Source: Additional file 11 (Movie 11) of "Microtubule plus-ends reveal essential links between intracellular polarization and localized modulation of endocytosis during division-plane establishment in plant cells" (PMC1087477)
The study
The authors film living tobacco BY-2 suspension cells expressing fluorescent microtubule markers, to learn how microtubules contribute to setting the plane of cell division. Plant cells are already known to form a cortical microtubule band, the preprophase band, that predicts the division site.

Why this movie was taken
It tests an inhibitor of polar auxin efflux, NPA (50 µM in the methods), reported to block vesicle trafficking without directly affecting microtubules or actin. One NPA-treated cell is shown in a single panel by confocal microscopy, apparently as a median optical section. Green marks microtubules; the marker is probably GFP-MAP4, but the movie caption does not name it. The caption gives 120 min of real time, played 550 times faster, in 270 frames. There is no printed clock or scale bar; the text in the picture is only an author credit.

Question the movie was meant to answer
How are the microtubules arranged over time in an NPA-treated dividing cell, and where and at what orientation is the division plane placed?

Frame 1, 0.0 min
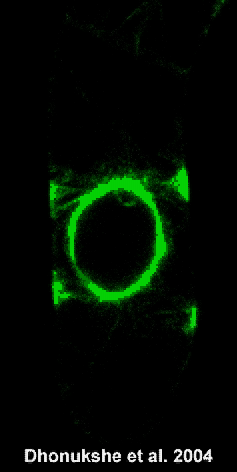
This is an NPA-treated tobacco BY-2 cell, a walled, elongated suspension cell with its nucleus suspended in cytoplasm. Before mitosis, such cells normally gather their cortical microtubules into one preprophase band around the nucleus. The band disappears as the spindle forms, but it leaves a cortical site to which the phragmoplast later guides the new cell plate. NPA, which blocks polar auxin efflux and reportedly vesicle trafficking, tests whether band placement and its use as a division site survive that disturbance.

The cell is in preprophase or prophase. Microtubules, probably labelled by GFP-MAP4, densely sheathe the nucleus, while the nuclear interior excludes the marker, so the envelope is presumably still intact. The rest of the cortex is nearly empty of microtubules, as expected once they have concentrated into bands. Unusually, the section cuts four cortical clusters, a pair on each side wall, with the cortex between them cleared; the right pair is spaced wider, its lower member lying beyond the lower end of the nucleus. The simplest reading is two separate, roughly transverse preprophase bands. One optical section cannot show which clusters belong together, so two oblique bands crossing each other, or one split or helical band, remain possible. Fine microtubules run from the clusters toward the nucleus, most clearly from the upper pair, and probably link it to both sites. The cell therefore appears to have marked two competing division sites.

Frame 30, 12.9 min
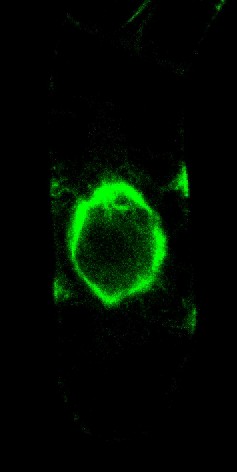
The cell is entering prometaphase: its nuclear envelope is starting to break down. The nuclear interior still excluded the marker at 9.8 min, but a faint haze appeared there by 10.3–10.7 min and is clear by 12.9 min, so cytoplasmic marker, probably with free tubulin, is leaking in. The sheath has meanwhile buckled, and short microtubule tufts push into the nuclear space near its upper end, probably to begin capturing chromosomes.

Before the leak, the perinuclear microtubules were already gathering unevenly. A slight thickening present on one flank from the start grew into a focus by about 4.5 min, and the lower end sharpened to a point by 8.5 min, with a thick mass at the upper end. Normally a prophase spindle forms two poles, on either side of a single band. The extra flank focus suggests poorly resolved polarity, perhaps because two bands pull on the nucleus, though this is a guess.

All the band clusters are being dismantled, at different speeds. By 12.9 min the upper right cluster still covers roughly three quarters of its starting area, the two lower ones about half, and the upper left one somewhat less; that one began thinning first, together with the microtubules that bridged it to the nucleus.

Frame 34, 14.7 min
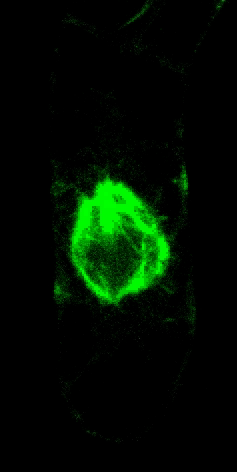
The nuclear envelope has now given way enough for microtubules to invade the nuclear space, and a spindle is starting to form from the former sheath. By 13.8 min, bundles were growing inward from the upper end, and by 14.7 min they had thickened into a dense wedge. Other bundles enter from the right flank and the lower right, so that side is now a meshwork. The darker region left in the middle probably holds the chromosomes, which are unlabelled.

Invasion from several places fits poorly resolved polarity: the flank focus sharpened into an outward point at 13.8–14.3 min, alongside the upper and lower ends. Whether it becomes a third pole or merges is still open.

The remaining band clusters fade together within about a minute. The persistent upper right one loses more than half its area by 14.7 min, when the lower right one is almost gone and the upper left nearly so. Their tubulin may be feeding the spindle. Any memory of the two sites must soon rest on something other than band microtubules.

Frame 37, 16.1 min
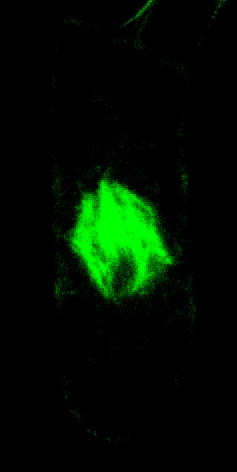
Microtubules now fill most of the former nuclear space, turning the hollow sheath into a disordered prometaphase spindle. The upper wedge lengthens downward and merges with bundles from the right flank, most abruptly between 15.2 and 15.6 min. By 16.1 min only a dark pocket near the lower end is free of dense microtubules. That pocket may hold chromosomes or simply be uninvaded, so the earlier dark region was not necessarily all chromosomes. Plant cells lack centrosomes, so this growth probably combines nucleation at the old nuclear surface with branching from existing microtubules.

The array is still not bipolar. The right-flank focus sharpens into a spike, a smaller corner appears on the left flank, and the top carries two peaks. The lower tip, closed at 14.7 min, loosens into two arms. Poles are therefore still being sorted out, and no division axis can be read yet.

The band clusters have faded to faint cortical traces, so little microtubule marking of either site remains.

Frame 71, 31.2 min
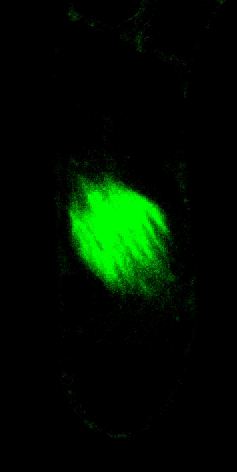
The cell has resolved its disordered array into a broad, bipolar but oblique spindle. By 18.7 min microtubules fill the lower pocket and the right-flank spike is gone, so that focus apparently merged rather than becoming a third pole. By 21.0 min the bundles run roughly parallel, from upper left to lower right. Bundling and motor-driven sorting probably did this, as in other acentrosomal spindles. Both ends stay blunt and frayed, so pole focusing remains loose.

The spindle is longest around 23.6 min. It then shortens and tilts further from the cell's long axis, while its lower right end thins into uneven bundles and haze. This could be rotation, partly out of the section, or bundles shortening as anaphase nears; saturated signal hides any chromosome plate or midzone, so anaphase cannot be called.

The cortex is nearly bare of microtubules at both former band sites. If the plate forms perpendicular to this axis, it would start oblique, though phragmoplast guidance could still correct it.

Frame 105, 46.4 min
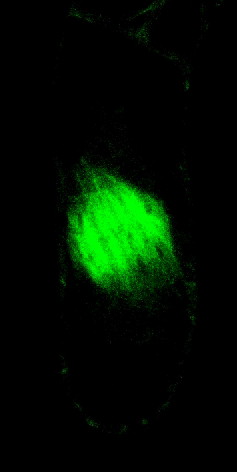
The cell is holding its oblique spindle, probably still in metaphase or late prometaphase. Over these 15 minutes the bundles keep their tilt and stay roughly parallel, while their frayed ends shift from moment to moment. This suggests continual microtubule turnover in an array whose overall length and axis are near steady. The shortening and tilting seen earlier did not continue, so that note's hint of approaching anaphase is weakened.

Small gaps between bundles become easier to see in the middle by 41.5–46.4 min, as the dense signal loosens slightly. They could be unlabelled chromosomes or simply spaces between bundles. No continuous midzone gap opens and the two halves do not separate, so anaphase has not visibly begun. The lower right end remains less dense than the rest.

The cell has now kept a bipolar spindle for about 25 minutes. Chromosome attachment may still be incomplete, but without an untreated cell this cannot be called an NPA-induced delay. No cortical band re-forms, and the division plane remains undecided.

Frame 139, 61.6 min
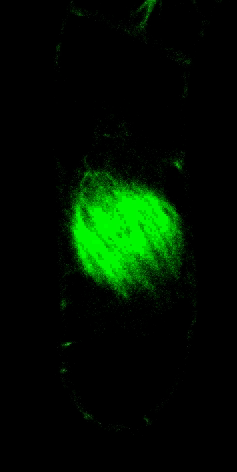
The cell keeps its oblique bipolar spindle, still most likely in metaphase or late prometaphase. The array neither lengthens along its axis nor opens a midzone gap over these 15 minutes, so there is no sign of anaphase. The parallel bundles mainly reshuffle, as expected of a spindle whose microtubules turn over, but they also drift slowly further from the cell's long axis, from a tilt of roughly 28° to 34°.

From about 58.9 min the upper left pole remodels. By 61.6 min its frayed bundles have given way to a dim pocket rimmed by fine, arched microtubules, while dense bundles stop short of it; the lower right end was already thin. Chromosomes are unlabelled, but with the spindle's length unchanged, loosening of poorly focused poles is a better reading than chromosomes arriving there.

A small microtubule-rich spot appears by 54.0 min at the right cortex near the spindle's upper end and persists. It is too isolated to be a re-formed band. The axis remains oblique, so a plate built across it would start tilted.

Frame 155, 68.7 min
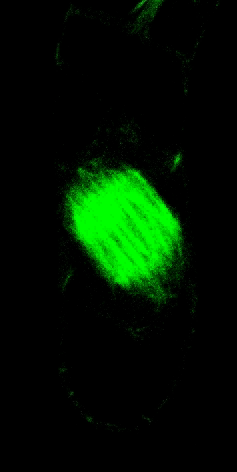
The cell has rebuilt its spindle into a straighter, tighter oblique array that is beginning to lengthen, possibly the first step of anaphase. Until about 66.5 min, dense bundles form a broad belt across the array's middle, between a dim upper left pole and a hazy lower right one, and its axial length stays constant. The dim ends therefore fit loosely organised poles in a metaphase spindle.

From 67.4 min the change is faster: dense bundles extend back into both dim zones, the bulging flanks straighten, and by 68.7 min the array is over a tenth narrower and nearly a fifth longer along its axis. Continuous bundles still cross the middle, with no visible midzone gap. Renewed bundling in a metaphase spindle could explain the tightening, but steady lengthening also suits elongation driven by sliding interzone microtubules. Because chromosomes are unlabelled, their separation cannot be seen.

The right cortical spot fades and returns, and a short streak appears on the left cortex, but no band re-forms. The tilt persists, so neither former band site has visibly reoriented the array.

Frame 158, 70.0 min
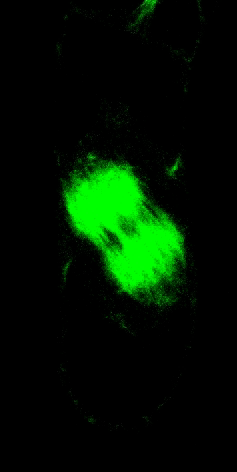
The cell is now almost certainly in anaphase: its single spindle is separating into two dense half-spindles. The middle starts to thin at 69.1 min, first near the left flank. By 69.6 min two gaps open between the bundles, and by 70.0 min the array has a waist on both flanks, crossed only by thinner bundles. Kinetochore microtubules probably shorten toward each pole and draw the unlabelled sister chromatids apart, leaving interzone microtubules between them. The gaps may also contain trailing chromosome arms.

The array also lengthens by about a tenth to a seventh in these 1.3 min, while the centres of its halves move apart by a similar distance. Spindle elongation therefore contributes clearly, probably through sliding of antiparallel interzone microtubules; how much poleward shortening adds cannot be read without labelled chromosomes. The lengthening continues a trend that began with the tightening after 67.4 min, so anaphase may have started slightly before the waist appeared.

The separation follows the oblique axis. The interzone, where a phragmoplast would normally assemble, therefore lies tilted, with its centre between the two former band levels. The small cortical bundles persist without forming a band. Whether the plate will be redirected to either site remains open.

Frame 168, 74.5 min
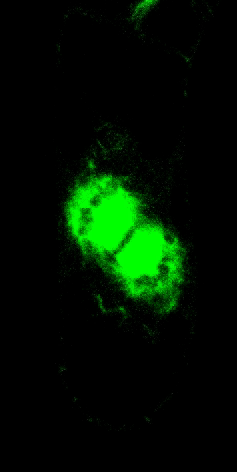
The cell is passing from anaphase into telophase, and its interzone microtubules are becoming an early phragmoplast. The split completes quickly: by 70.9 min only a faint haze joins two rounded masses. From 72.3 min their facing edges flatten and draw together, leaving a thin dark midline by 73.6 min. New microtubules growing toward the midline probably close the gap. The line resembles the marker-poor midzone of other phragmoplasts, where vesicles build the plate, but plate membrane is unlabelled, so vesicle delivery under NPA cannot be judged.

Dark pockets open on the poleward side of each mass from 72.3 min and form arcs by 74.5 min. They are probably the sister chromatids, now near the poles as polar microtubules thin.

The midline lies across the oblique axis, so division is starting tilted, between the former band levels. The phragmoplast is still short of both side walls, and the right cortical bundle has faded by 74.5 min. Neither band site is visibly guiding it yet.

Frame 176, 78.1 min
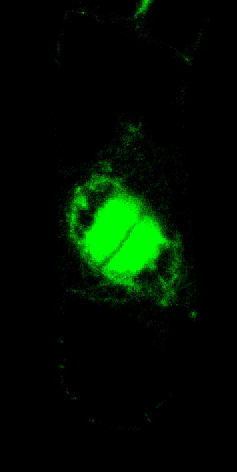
The cell is building a young phragmoplast, which widens across the interzone while shortening along the division axis. The two dense microtubule sets flatten into facing slabs, and the marker-poor midline lengthens by roughly half by 78.1 min, mostly toward the lower left. Phragmoplasts generally widen by adding microtubules at their edges; here the lower left edge probably advances faster. The narrow midline persists along its length, consistent with two opposed sets whose plus ends meet at the plate, though plate membrane remains unlabelled.

Polar microtubules thin to a strand-like rim around enlarging dark pockets on both sides. These pockets probably contain the daughter chromosome masses, perhaps starting to re-form nuclei, and the lost polar tubulin may feed the phragmoplast.

The midline keeps its tilt as it lengthens, and both ends remain short of the side walls. Fine microtubules reach toward the left cortex below the phragmoplast, but no correction toward either former band site is visible.

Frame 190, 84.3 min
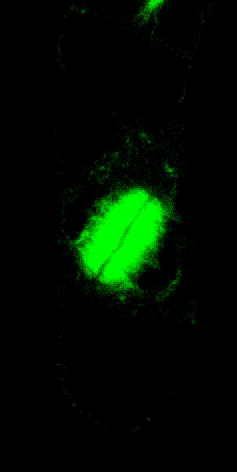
The cell is extending its young phragmoplast while disassembling most of the microtubules around the daughter chromosome masses. The marker-poor midline lengthens by roughly half at both ends and by 84.3 min nearly spans the array. Meanwhile the array narrows along the division axis, so its microtubules are probably being lost on the poleward side while new ones are added at the edges. The rim around the upper left pocket breaks up by 82.1 min, but an arc remains beside the lower right one. That loss fits tubulin moving into the phragmoplast.

The array has not visibly hollowed into a ring, though saturation could hide thinning at its centre.

The midline does not correct toward transverse; after about 82 min it tilts a few degrees closer to the cell's long axis, to about 34° from it. Extended straight, it would meet the right wall a little above the former upper band site, but the left wall nearly half a cell width below the lower one. Straight growth alone would therefore miss the lower left site, so reaching it would require the edge to be steered. Both ends remain short of the walls.

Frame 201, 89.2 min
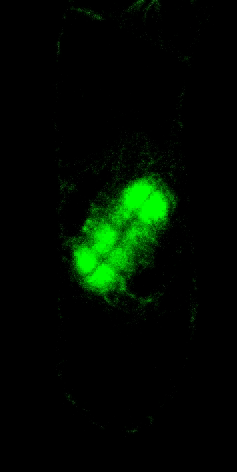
The phragmoplast is hollowing from a solid disc toward a ring, dismantling its central microtubules while dense pairs persist at both edges. Thinning becomes visible by 87.4 min and speeds up, until by 89.2 min the middle is mostly haze, with one denser clump left toward the lower left. The edges stay saturated, so this is not general dimming, though saturation may have hidden an earlier start.

Central loss normally follows local plate consolidation and frees tubulin for growth at the rim. Here, the paired edges move outward, approaching both side walls without visibly touching them. The transition suggests that NPA has not stopped plate assembly at the centre, but the plate membrane is unlabelled. The clump probably marks a patch where disassembly lags.

Most of the marker-poor midline stays strongly oblique, about 35° from the cell's long axis. Its lower left end, however, begins to bend: by 88.8–89.2 min the outermost stretch there lies nearer 45°, and its tip moves almost straight toward the side wall instead of continuing down the oblique line. This may be the first steering toward the lower left band site, since straight growth would have passed below it, although the bend is still small.

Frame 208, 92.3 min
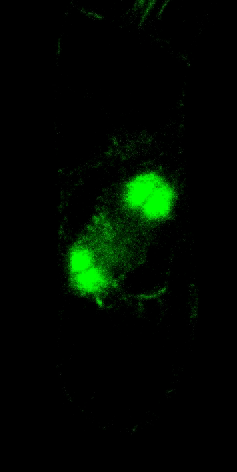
The phragmoplast has nearly finished hollowing into a ring, which this section cuts as two dense microtubule pairs. Its lagging central clump fades between 89.7 and 91.0 min, and by 92.3 min only weak haze joins the pairs. The edges stay dense, so depolymerisation is confined to the older centre, and the freed tubulin probably supports growth at the rim. This fits a plate maturing at its centre despite NPA, though membrane remains unlabelled.

Both edges advance a little and remain short of the side walls. The lower left edge turns further: its marker-poor midline, about 45–50° from the cell's long axis at 89.2–89.7 min, reaches 60–70° by 92.3 min, while the upper right one keeps its steeper line of about 40°. The edge advances at a constant level, heading for the left wall at the former lower band site rather than below it. This supports guidance by that cortical site, although contact with cortical cytoplasm could also deflect it. The overall plane stays oblique, consistent with a plate joining the lower left and upper right sites.

A microtubule arc along the lower daughter's far side sharpens, probably at its re-forming nuclear surface.

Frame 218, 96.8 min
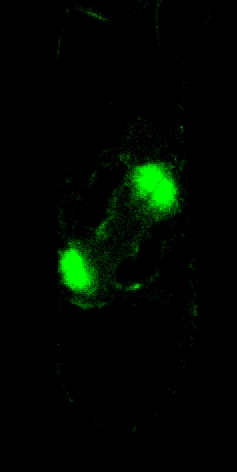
The phragmoplast ring keeps expanding, and its lower left edge now appears to reach the side wall, the first likely contact with the cortex. That edge moves straight outward at a constant level and closes its gap by about 96.8 min, meeting the wall within the span of the former lower band cluster, once the cell's slow drift is allowed for. The upper right edge climbs obliquely and stops just short of the opposite wall. Expansion is therefore reaching the two sides at different times and levels. Because the left edge left its earlier oblique course to arrive here, guidance by a remembered lower left site is now more likely than undirected growth. Fusion with the wall cannot be seen.

The lower left pair loses its marker-poor midline by 94.6 min and becomes one compact mass. The ring edge may be tilting out of section, or saturation may hide the gap, so its local plane can no longer be read, only its path. The upper right midline stays steep.

Haze in the older centre thins further, leaving fine microtubules along the plate-facing borders of both daughters, probably at their re-forming nuclear surfaces. A new arc forms beneath the lower left edge.

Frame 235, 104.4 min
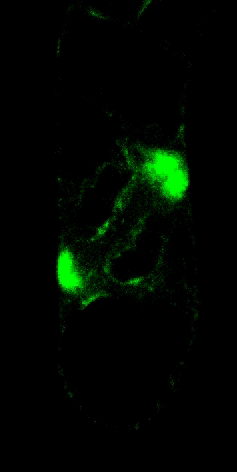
The phragmoplast ring now appears to span the section from wall to wall. Its upper right edge keeps climbing obliquely and seems to touch the right cortex between about 101.7 and 104.4 min, several minutes after the left contact. The two meeting points lie at clearly different levels, each within a band's width of the former lower left and upper right clusters. The line joining them is about 50° from the cell's long axis, less steep than the young phragmoplast's roughly 35°, because the left margin turned. A plate linking those two sites is now the best reading, whether they belonged to two transverse bands or to a single oblique one. Membrane fusion remains unseen.

The lower left edge narrows into a compact wedge against its wall, probably because microtubules disassemble on its inner side once local expansion has ended. The upper right edge keeps its steep marker-poor midline until 103.0 min, then loosens and the line blurs, so it may be starting the same transition.

Microtubules strengthen along both daughters' plate-facing borders, outlining the dark, presumably re-forming nuclei, while haze between them thins. Strands link the ring edges to these surfaces, suggesting that tubulin is returning to perinuclear arrays as cytokinesis nears completion.

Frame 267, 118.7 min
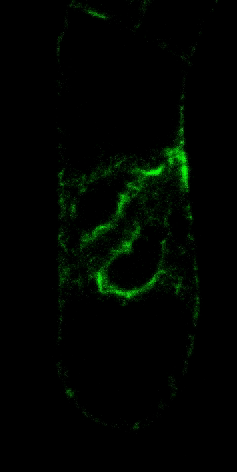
The cell is completing cytokinesis: its phragmoplast disassembles and microtubules return to interphase-type arrays. The lower left edge thins against its wall and is gone by 113.8 min. The upper right edge, which arrived later, shrinks more slowly, keeps a dense core until about 111.5 min and is a thin cortical remnant by 118.7 min. Loss in the order of contact fits each edge dismantling once its plate margin has attached, although membrane fusion is unlabelled.

Freed tubulin probably feeds the perinuclear microtubules, which strengthen around both daughter nuclei, most strongly beneath the lower one. Cortical microtubules also return gradually along both side walls, rising from about 108 min and clearest by 116–119 min, as expected in early G1.

The nuclei's facing borders stay parallel and oblique, so the plane did not become transverse. Its margins nevertheless ended at the lower left and upper right cluster sites, which supports partial steering to remembered cortex. NPA therefore did not visibly prevent cytokinesis or all phragmoplast guidance here. The oblique plane follows the abnormal band pattern and tilted spindle, but one cell seen in a single section cannot prove NPA caused either.

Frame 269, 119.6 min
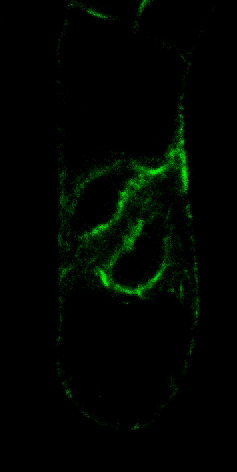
The two daughter cells, presumably separated by an unlabelled plate, stay in early G1, and little changes in under a minute. Their perinuclear microtubules remodel slightly: the arc on the upper nucleus's far side becomes more continuous, and a short bundle at the lower nucleus's left corner swings a little. This suggests dynamic microtubules growing on or along the nuclear surfaces.

The bundle along the right wall keeps thinning, losing over a quarter of its brightest area in this interval, while a strand still joins it to the upper nucleus's microtubules. Continued shrinkage fits a last remnant of the phragmoplast edge, although new cortical microtubules are also gathering along that wall and may make up part of it.

No phragmoplast reappears between the nuclei, and their facing borders remain oblique. The division therefore ends on an oblique plane, most consistent with a plate joining the lower left and upper right cluster sites, although neither the plate nor its attachments were directly seen.

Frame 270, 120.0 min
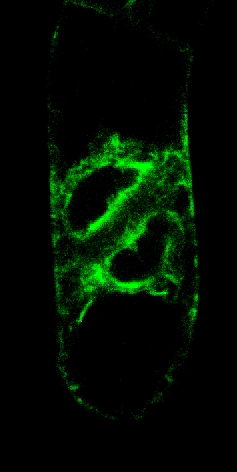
The two daughters are in the same early G1 state, with microtubules surrounding both nuclei, but this last step cannot be read as 27 seconds of growth. Nearly every array brightens at once and even the rigid side walls shift, so the section was probably refocused or resampled, perhaps after a time gap.

What the new view adds is structural. Microtubules enclose the upper nucleus almost completely, densest along its plate-facing border, and the lower nucleus still appears indented on its plate-facing side. Strands fan from both nuclear surfaces into the surrounding cytoplasm, one running from the lower nucleus toward the left cortex, which fits nuclear-surface microtubules helping to repopulate the cortex. The compact right-wall bundle is now a thinner cortical line, continuous with microtubules along that wall, so remnant and new cortical array can no longer be told apart.

No phragmoplast lies between the nuclei, and their facing borders remain parallel and strongly oblique. The tilted division therefore holds in this view too, although the plate itself is still unlabelled.

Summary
Plant cells mark a cortical division site with a preprophase band, then guide a phragmoplast, the microtubule array that builds the cell plate, toward it. At 0.0 min this NPA-treated cell has a microtubule-sheathed nucleus and four cortical clusters, most simply two preprophase bands. Marker enters the nucleus from 10.3–10.7 min as the envelope breaks down, and the clusters fade to traces by 16.1 min. Microtubules invade from several places, then sort into one oblique bipolar spindle by about 21 min. It keeps a constant length, with remodelling, until it lengthens from 67.4–67.8 min and visibly separates in anaphase from 69.1 min. Interzone microtubules form an early phragmoplast by 73.6–74.5 min. It widens and hollows into a ring from 87.4 min, while its lower left edge bends from about 88.8 min. It appears to reach the left wall by 96.8 min and the right by 101.7–104.4 min. The edges then disassemble, and microtubules surround both daughter nuclei and return to the cortex by 119 min. Chromosomes and plate membrane are unlabelled, so their behaviour is inferred.

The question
The movie answers this partly. Microtubules pass from an apparent double band (0.0 min) through a single oblique spindle (46.4 min) to an oblique phragmoplast (74.5 min). Its midline lies about 34° from the cell's long axis at 84.3 min and, extended straight, would have met the left wall well below the lower band site. The left edge instead turned and met the wall at that site, and the right edge met the upper site, so the final plane lies about 50° from the long axis: still strongly oblique, but partly redirected onto remembered cortex. The nuclei's facing borders remain oblique at 120.0 min. The sequence, tilt and turn are clear. The three-dimensional band structure and plate attachment are not: the lower left and upper right clusters could belong to two transverse bands or to one of two crossing oblique bands. One cell without a matched untreated control cannot show that NPA caused the abnormal bands or tilt. In another cell of this study, with no inhibitor named in its caption, a plate tilted by about 13° swings to within about 3° of transverse in 2 min, so complete correction is possible in these cells.

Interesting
1. A third microtubule focus sharpens on the nuclear flank by 13.8–16.1 min and disappears by 18.7 min. Two bands may disturb spindle polarity before bundling and motors restore two poles; the band is known to support timely formation of a normal bipolar spindle [PMC4410512]. The focus is clear; the cause is a guess. Imaging double- and single-band cells in three dimensions, with and without NPA, would test it.

2. The plate joins the lower left and upper right clusters, and the spindle lies roughly perpendicular to that diagonal. Spindles normally lie perpendicular to the band's plane [PMC4410512], so one oblique band could explain both; alternatively two transverse bands each supplied half a division site, chosen by a tilted spindle. The late turn of the left edge favours cortical guidance in either case. Image the bands in three dimensions, label plate membrane and a retained site marker such as TANGLED, then ablate one site.

3. Phragmoplast edges disassemble in the order they appear to reach the wall, each roughly 15 min after contact: the left is gone by 113.8 min, and only a thinning remnant is left on the right by 119.6 min. Contact may trigger local disassembly; in maize, loss of TANGLED doubles the time the phragmoplast takes to disassemble at the cortex [PMC11234383], which suggests the site itself may help. I am moderately sure of the order, not the trigger. Imaging plate fusion alongside microtubules, and delaying one contact, would test it.

